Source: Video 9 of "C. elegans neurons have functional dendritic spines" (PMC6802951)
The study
The authors use light and electron microscopy, calcium imaging and genetics to examine spine-like protrusions on the dendrites of GABAergic DD motor neurons, which receive cholinergic input.

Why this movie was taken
It tests local stimulation. In a live, glued L4 worm (strain NC3569), DD neurons express the calcium sensor GCaMP6s; cholinergic DA and VA neurons express the red-light-activated channel ceChrimson and nuclear GFP (black asterisks: DA/VA nuclei, a fixed marker, not calcium). The display appears colour-coded by intensity. The DD1 soma is labelled. Arrows: white, spine targeted with 561 nm light; red, adjacent spine; yellow, distant spine (at least 9 µm away). Below, intensity traces build up on a printed 0-40 s axis; the yellow band (about 9-11 s) is the 561 nm window, where values are interpolated. The caption swaps red and white for the traces, so their assignment is uncertain. Confocal, one image every 2 s. Scale bar 5 µm.

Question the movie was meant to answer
Does GCaMP6s signal in the three marked spines change around the local light stimulus, and if so where, when and for how long?

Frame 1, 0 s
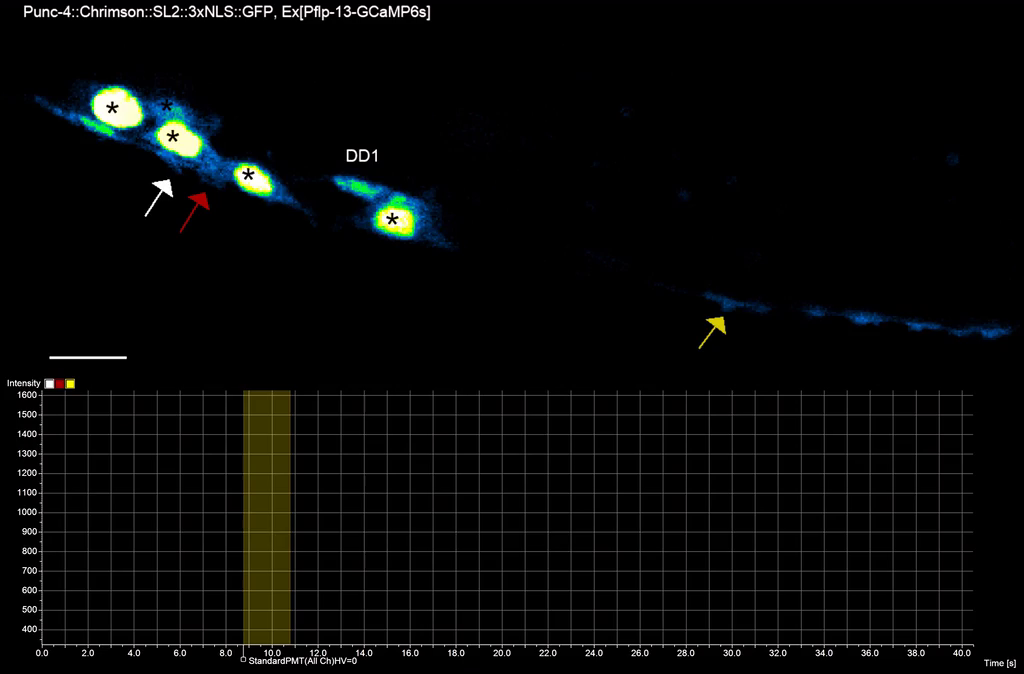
DD1 is a GABAergic motor neuron that relays excitation from the ventral nerve cord into muscle inhibition. By the L4 stage, as known from other work, DD neurons receive cholinergic input on ventral dendrites and release GABA onto dorsal muscle, so that one side relaxes as the other contracts. Their dendritic spines face presynaptic cholinergic terminals. Here 561 nm light should open ceChrimson in DA/VA membrane near one spine, depolarize it and release acetylcholine. Receptors on the DD spine would then admit cations, and calcium entering directly, through voltage-gated channels or from internal stores would brighten GCaMP6s. The adjacent spine, about 2-3 µm away, tests whether calcium or transmitter spreads locally; the distant one, tens of µm away beyond the DD1 soma, tests whether the whole dendrite responds.

The system is now unstimulated. GCaMP6s is dim in all three marked spines and along the distant dendrite, consistent with low resting calcium, though sensor abundance and process thickness also set brightness. The brightest objects are DA/VA nuclei filled with GFP, which say nothing about activity; their glow may raise the apparent baseline of the two nearby spines. No trace has been plotted yet, so each spine's baseline stability is still unknown.

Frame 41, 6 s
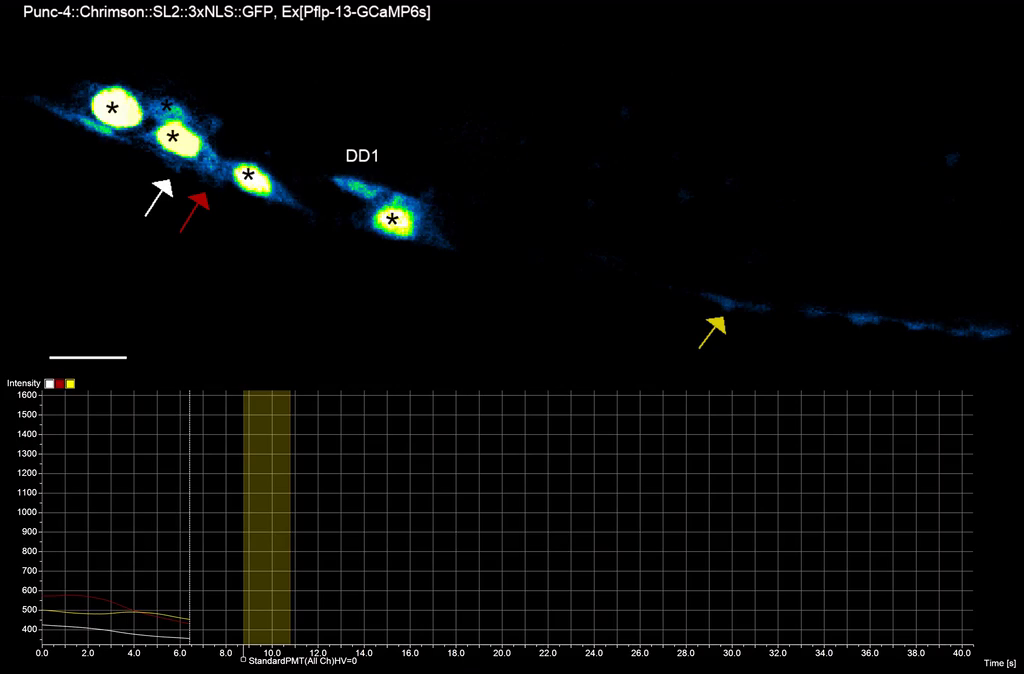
The DD1 dendrite stays at rest before the stimulus, with no calcium rise in any of the three spines. GCaMP6s signal instead drifts down by unequal amounts: by the traces, one nearby spine falls from about 570 to 430 and the other from about 425 to 355 (which is the target is uncertain), while the distant spine ends near 455 after starting near 500. The DD1 soma also dims slightly.

Bleaching of GCaMP6s could contribute to a decline across the cell, but it should remove a similar fraction everywhere. The losses here are about 25%, 16% and 9%, so the steeper fall in one nearby spine may also include calcium being pumped out after earlier activity. Neighbouring DA/VA nuclei hold nearly constant, including the dimmest one, so fading nuclear glow or a general loss of focus is a weaker explanation.

Chrimson channels also absorb some blue light, so the GCaMP6s excitation could itself have triggered acetylcholine release. The absence of a rise argues against strong, growing drive of this kind. A later evoked rise would have to reverse this falling baseline.

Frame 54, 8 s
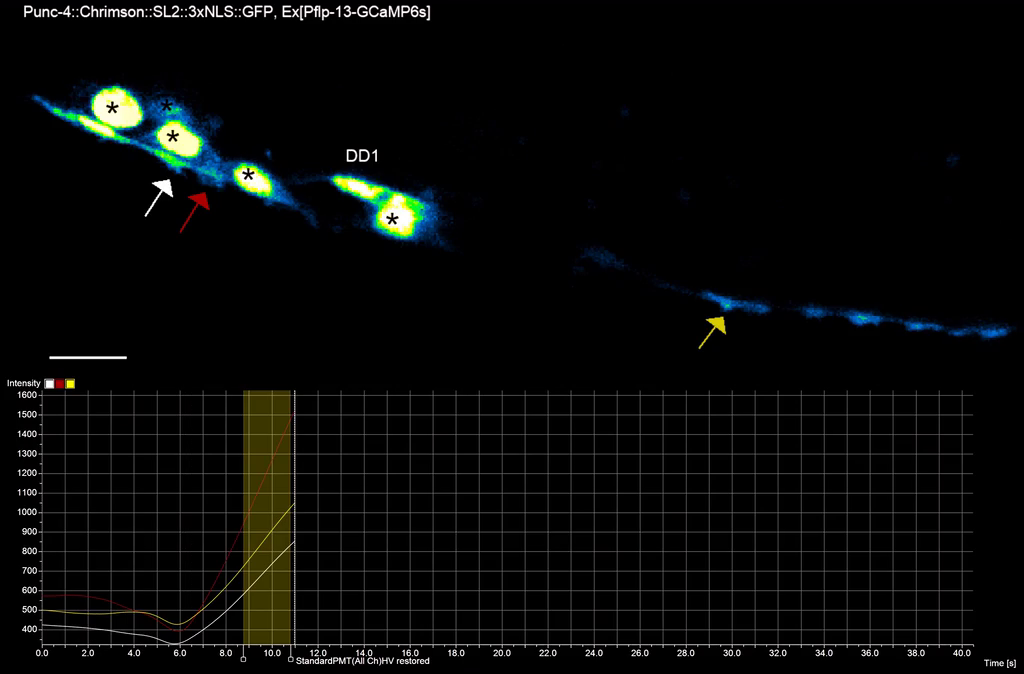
DD1 has switched to a high-calcium state from soma to dendrite. By the movie's printed clock this frame is at about 11 s, just after the light. Compared with the last sample before the light (about 6.4 s), GCaMP6s rises in all three spines, from roughly 430 to 1500 in one nearby spine, 355 to 850 in the other and 455 to 1050 in the distant one. The dendrite beside the targeted spine gains more signal than at the adjacent spine, so the steepest trace probably belongs to the target.

The DD1 soma brightens too, while the dimmest DA/VA nucleus does not, arguing against a detector-gain change. Calcium is unlikely to diffuse tens of µm this fast. More likely, acetylcholine depolarized DD1 and voltage-gated channels admitted calcium widely, or the excited DA/VA neurons released transmitter at many sites. The distant dendrite's link to the DD1 soma is too dark to follow over about 8 µm; it is probably DD1's own, but neighbouring DD neurons meet at gap junctions (PMC9665852), so a coupled neighbour is possible. Scattered light or a coincident spontaneous event also remains possible.

The dip near 6 s and the apparent rise before the light are probably curve-fitting across unsampled time, so onset order is unresolved.

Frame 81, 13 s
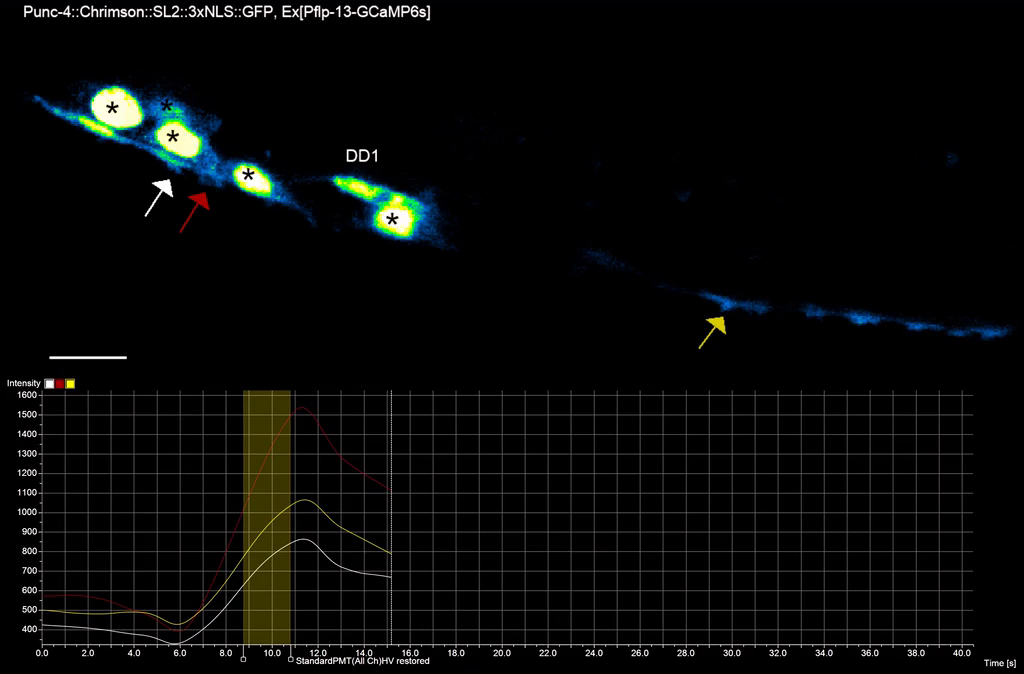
DD1 is now recovering: calcium falls in all three spines together once the light is off. By the printed clock, GCaMP6s is highest at the first sample after the light (about 11 s). By about 15 s it has dropped from roughly 1500 to 1110 in the probable target, 1050 to 790 in the distant spine and 850 to 670 in the remaining nearby spine. About 60% of each rise remains, so the spines differ in response size more than in recovery rate. The DD1 soma and dendrite dim too, while the dimmest DA/VA nucleus does not, arguing against bleaching or lost focus.

Probably, ceChrimson closes, cholinesterase removes acetylcholine, DD1 repolarizes, and pumps export or sequester calcium. Channel closure and transmitter clearance usually take well under a second, so the seconds-long tail more likely reflects slow calcium removal, continuing DD1 activity and GCaMP6s's slow release of calcium. The shared decline again favours a cell-wide event over one confined to the targeted spine.

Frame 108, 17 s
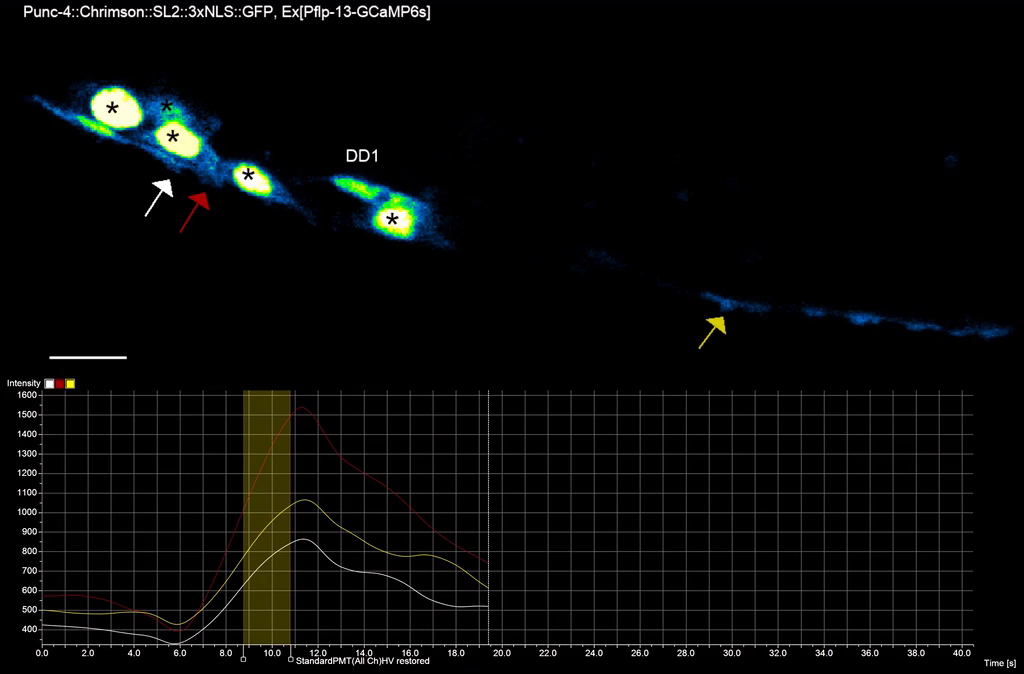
DD1 keeps clearing calcium, and about a third of each spine's evoked rise now remains. By the printed clock (about 15 to 19 s), GCaMP6s falls from roughly 1110 to 740 in the probable target, 790 to 615 in the distant spine and 670 to 520 in the other nearby spine. The DD1 soma and the dendrite near the target dim as well, while the DA/VA nuclei hold steady.

The spines do not fall in lockstep. The distant spine pauses near 775 while both nearby spines drop, then falls as the less responsive nearby spine levels off. These could be brief local calcium entry or uneven clearance, but single-sample deviations may be noise, and the dendrite beyond the distant spine dims steadily throughout.

Signal halves roughly 5-7 s after the light. In another recording of DD1 from this study, spontaneous GCaMP6s transients halve in about 2-3 s, and calcium leaves sensors of this family at about 1-5 per second in vitro (PMC5138832). The sensor alone therefore probably does not explain the tail; lingering DD1 depolarization, calcium release from stores or slow pumping likely contributes.

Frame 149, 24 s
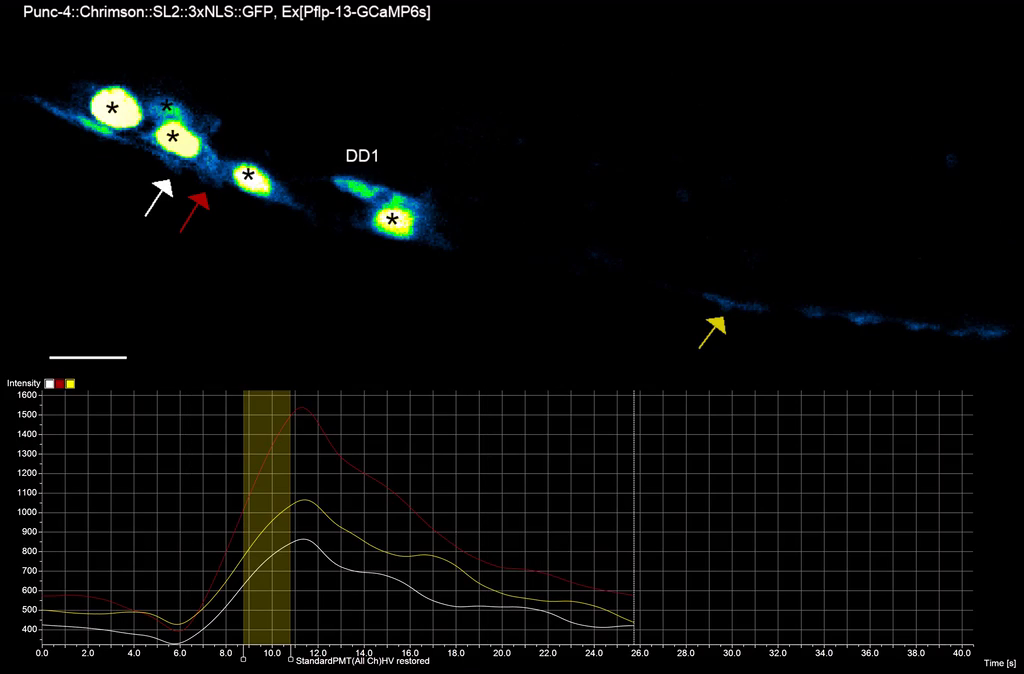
DD1 has nearly returned to its resting calcium level, about 15 s after the light by the printed clock (now about 26 s). GCaMP6s falls from roughly 740 to 580 in the probable target, 615 to 440 in the distant spine and 520 to 420 in the other nearby spine. These values are close to or below where each trace began (about 570, 500 and 425). The DD1 soma and distant dendrite also dim while the DA/VA nuclei change little.

The decline has slowed, as expected when pumps work against a shrinking calcium excess. Against the lower levels of the last sample before the light, both nearby spines still hold roughly a seventh of their rise, while the distant spine has none left. Bleaching could also make recovery look more complete.

The two less responsive spines step down at different times, but by about 100 units, similar to pre-light drift, so independent spine activity remains unproven. Continued GCaMP6s excitation triggers no second rise, suggesting that blue light alone does not sustain the response.

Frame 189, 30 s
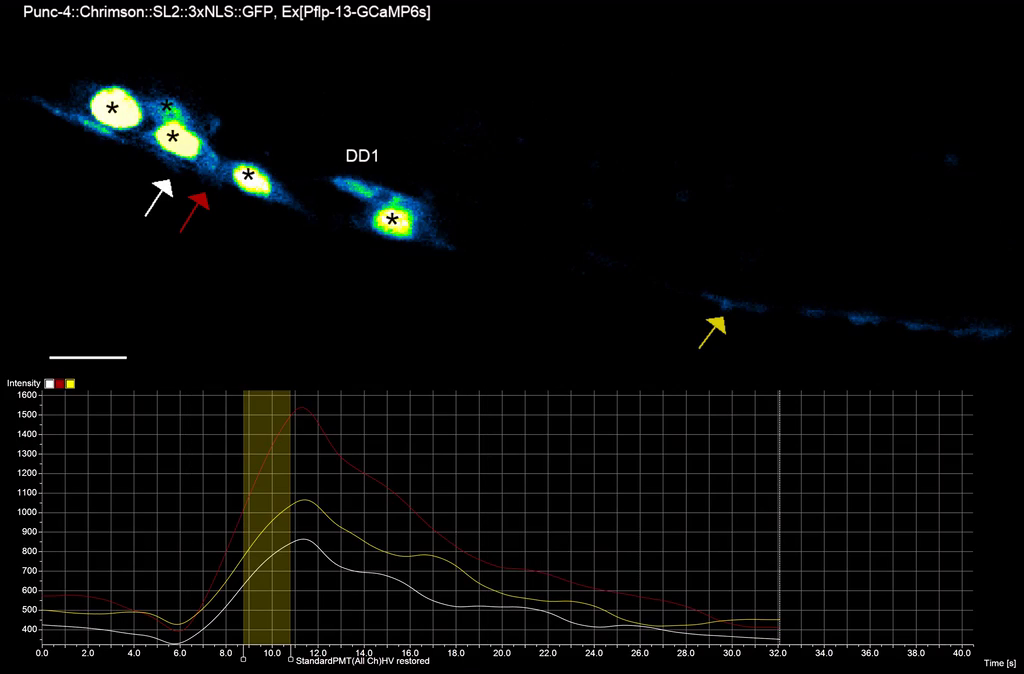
DD1 finishes clearing its evoked calcium and returns to rest about 20 s after the light. By the printed clock (about 26 to 32 s), GCaMP6s falls from roughly 580 to 410 in the probable target and from 420 to 350 in the other nearby spine, while the distant spine stays near 420-455. All three now sit at or just below their last pre-light samples (about 430, 355 and 455), with the two nearby spines reaching that level later than the distant one.

The DD1 soma and the dendrite beside the target dim as well, so the last clearance still involves the cell body. The late nearby tail could mean slower calcium removal there. Fading GFP glow is a weaker explanation, because the neighbouring DA/VA nuclei change by only a few percent and the dimmest one does not fade. Bleaching of GCaMP6s may help explain why every spine ends below its starting value. The distant spine's slight upturn is within noise, so no second response is evident.

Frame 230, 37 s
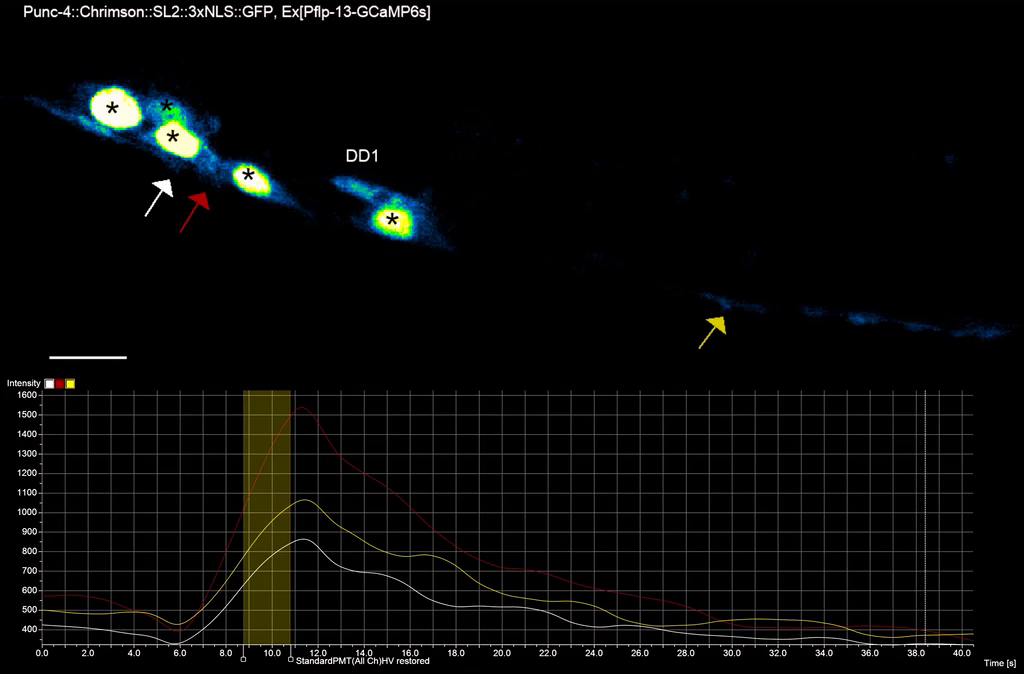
DD1 stays at its low-calcium rest, with no second response through the end of this interval (printed clock about 32 to 38 s). GCaMP6s holds near 390-420 in the probable target and slips from about 350 to 325 in the other nearby spine. The distant spine steps down from about 455 to 370, and the DD1 soma dims slightly, while the DA/VA nuclei stay steady.

All three spines now sit below their last pre-light samples, the distant one by about 85 units and the nearby ones by about 30-40, so those samples were not a fixed floor. Calcium may have been slightly raised before the light, or bleaching may have lowered GCaMP6s. A general loss of focus fits less well, because the dimmest nucleus does not dim.

Overall, all three spines show one transient, largest in the probable target and cleared over about 20 s. This fits DD1-wide excitation after local light better than calcium confined to one spine. In another unstimulated DD1 recording from this study, two spontaneous transients spread through shaft and spines within 84 s, so a single trial cannot exclude spontaneous activity or scattered light.

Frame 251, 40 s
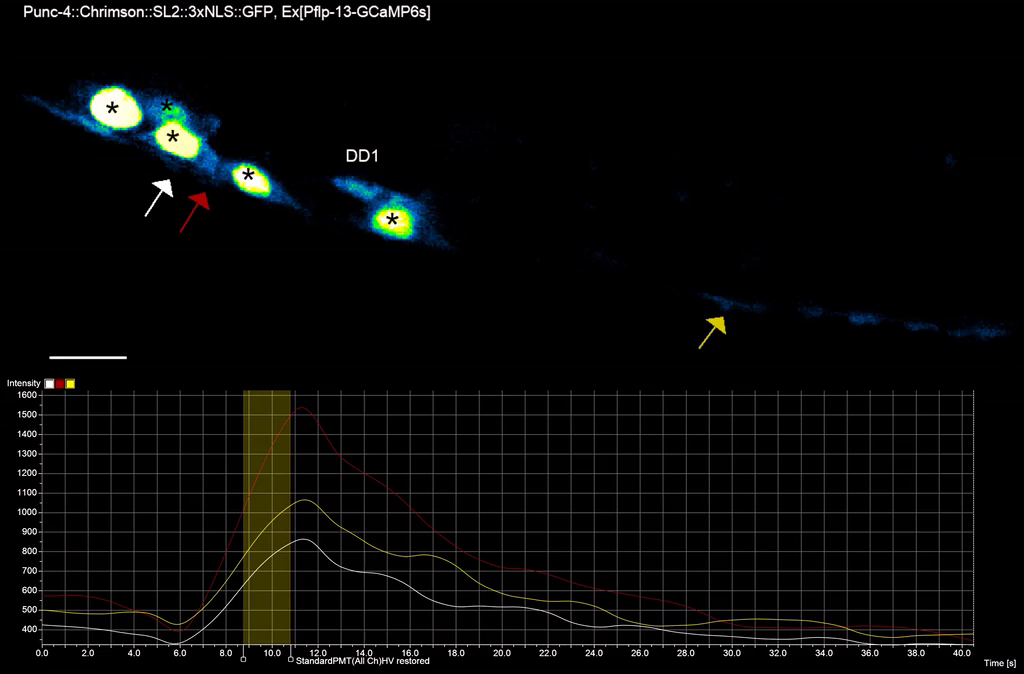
DD1 remains at its low-calcium rest, with no second response by the last sample (printed clock about 38 to 40 s). GCaMP6s slips from roughly 390 to 345 in the probable target, but stays near 375 in the distant spine and near 325 in the other nearby spine. The DD1 soma, the dendrites and the DA/VA nuclei look almost unchanged.

The probable target now sits about 85 units below its last pre-light sample, as the distant spine already did, so this spine's baseline drifts too. A little calcium may still have been leaving that spine, or bleaching lowered its signal. A dip this small resembles the pre-light drift.

The lasting quiet shows that continued GCaMP6s excitation alone does not keep DD1 active. It does not separate a light-driven transient from a spontaneous one: in an unstimulated DD1 recording from this study, spontaneous transients came about 32 s apart with quiet between them. The timing just after the light favours the pulse as the trigger, but one trial cannot prove that, nor show whether calcium rose first in the targeted spine.

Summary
DD1 receives acetylcholine from DA/VA neurons and, from other work, passes excitation on as GABA inhibition of muscle. Red light should open ceChrimson in DA/VA membrane, release acetylcholine and depolarize DD1, and GCaMP6s reports the resulting calcium.

By the printed clock, calcium was low and drifting down until the last pre-light sample at about 6.4 s. At about 11 s, just after the light, GCaMP6s had risen in all three spines: from about 430 to 1500 in the probable target, 455 to 1050 in the distant spine and 355 to 850 in the other nearby spine. The DD1 soma and dendrites brightened too, so the whole cell probably became excited. Calcium then fell in all three spines, losing half its rise by about 16-18 s and reaching near-rest by 26-32 s, with no second response by 40 s. DA/VA nuclei stayed comparatively steady. The slow recovery probably combines calcium pumping, lingering depolarization and sensor kinetics. Bleaching may explain the low final values; focus loss is less likely, because the dimmest nucleus did not fade.

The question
Yes, GCaMP6s rose in all three spines around the light. The 0 s frame shows rest, the 8 s frame (clock about 11 s) the high state, and the 17, 30 and 40 s frames the recovery. The response lasted about 15-20 s and was largest in the probable target, but it also reached the adjacent spine about 2 µm away and the distant one about 37 µm away.

The movie answers partly. Location and duration are clear, although the trace assignment remains uncertain and the distant dendrite cannot be followed to the DD1 soma. Onset and order are not, because there is no sample between about 6.4 and 11 s. Cause is not proven: this is one trial without a no-light control, and an unstimulated DD1 recording from the same study shows two dendrite-wide spontaneous transients in 84 s. Those halved in about 2-3 s, faster than the 5-7 s here.

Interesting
1. Response does not fall steadily with distance. The adjacent and distant spines both rise about 2.3- to 2.4-fold, the probable target about 3.5-fold. A cell-wide signal plus extra local input at the target could explain this. Moderately sure, since nuclear GFP glow distorts nearby baselines. Test by targeting each spine in turn, with faster imaging and a red nuclear marker.

2. An unmarked stretch of process beside the end DA/VA nucleus, beyond the target and away from the DD1 soma, brightens strongly at about 11 s and then dims. It could be a site of strong calcium entry or simply a thicker process. The change is clear, its cause uncertain. Test with a calcium-insensitive fill and a receptor or calcium-channel marker.

3. Decay is uneven: the distant spine pauses near 775 at about 15-17 s while the nearby spines and the dendrite beyond it keep falling. This could be renewed local calcium entry or store release. Low confidence, given about one sample per pause. Test with faster repeats, and with mutants lacking store-release channels (unc-68) or the voltage-gated channel EGL-19 (reduced function).

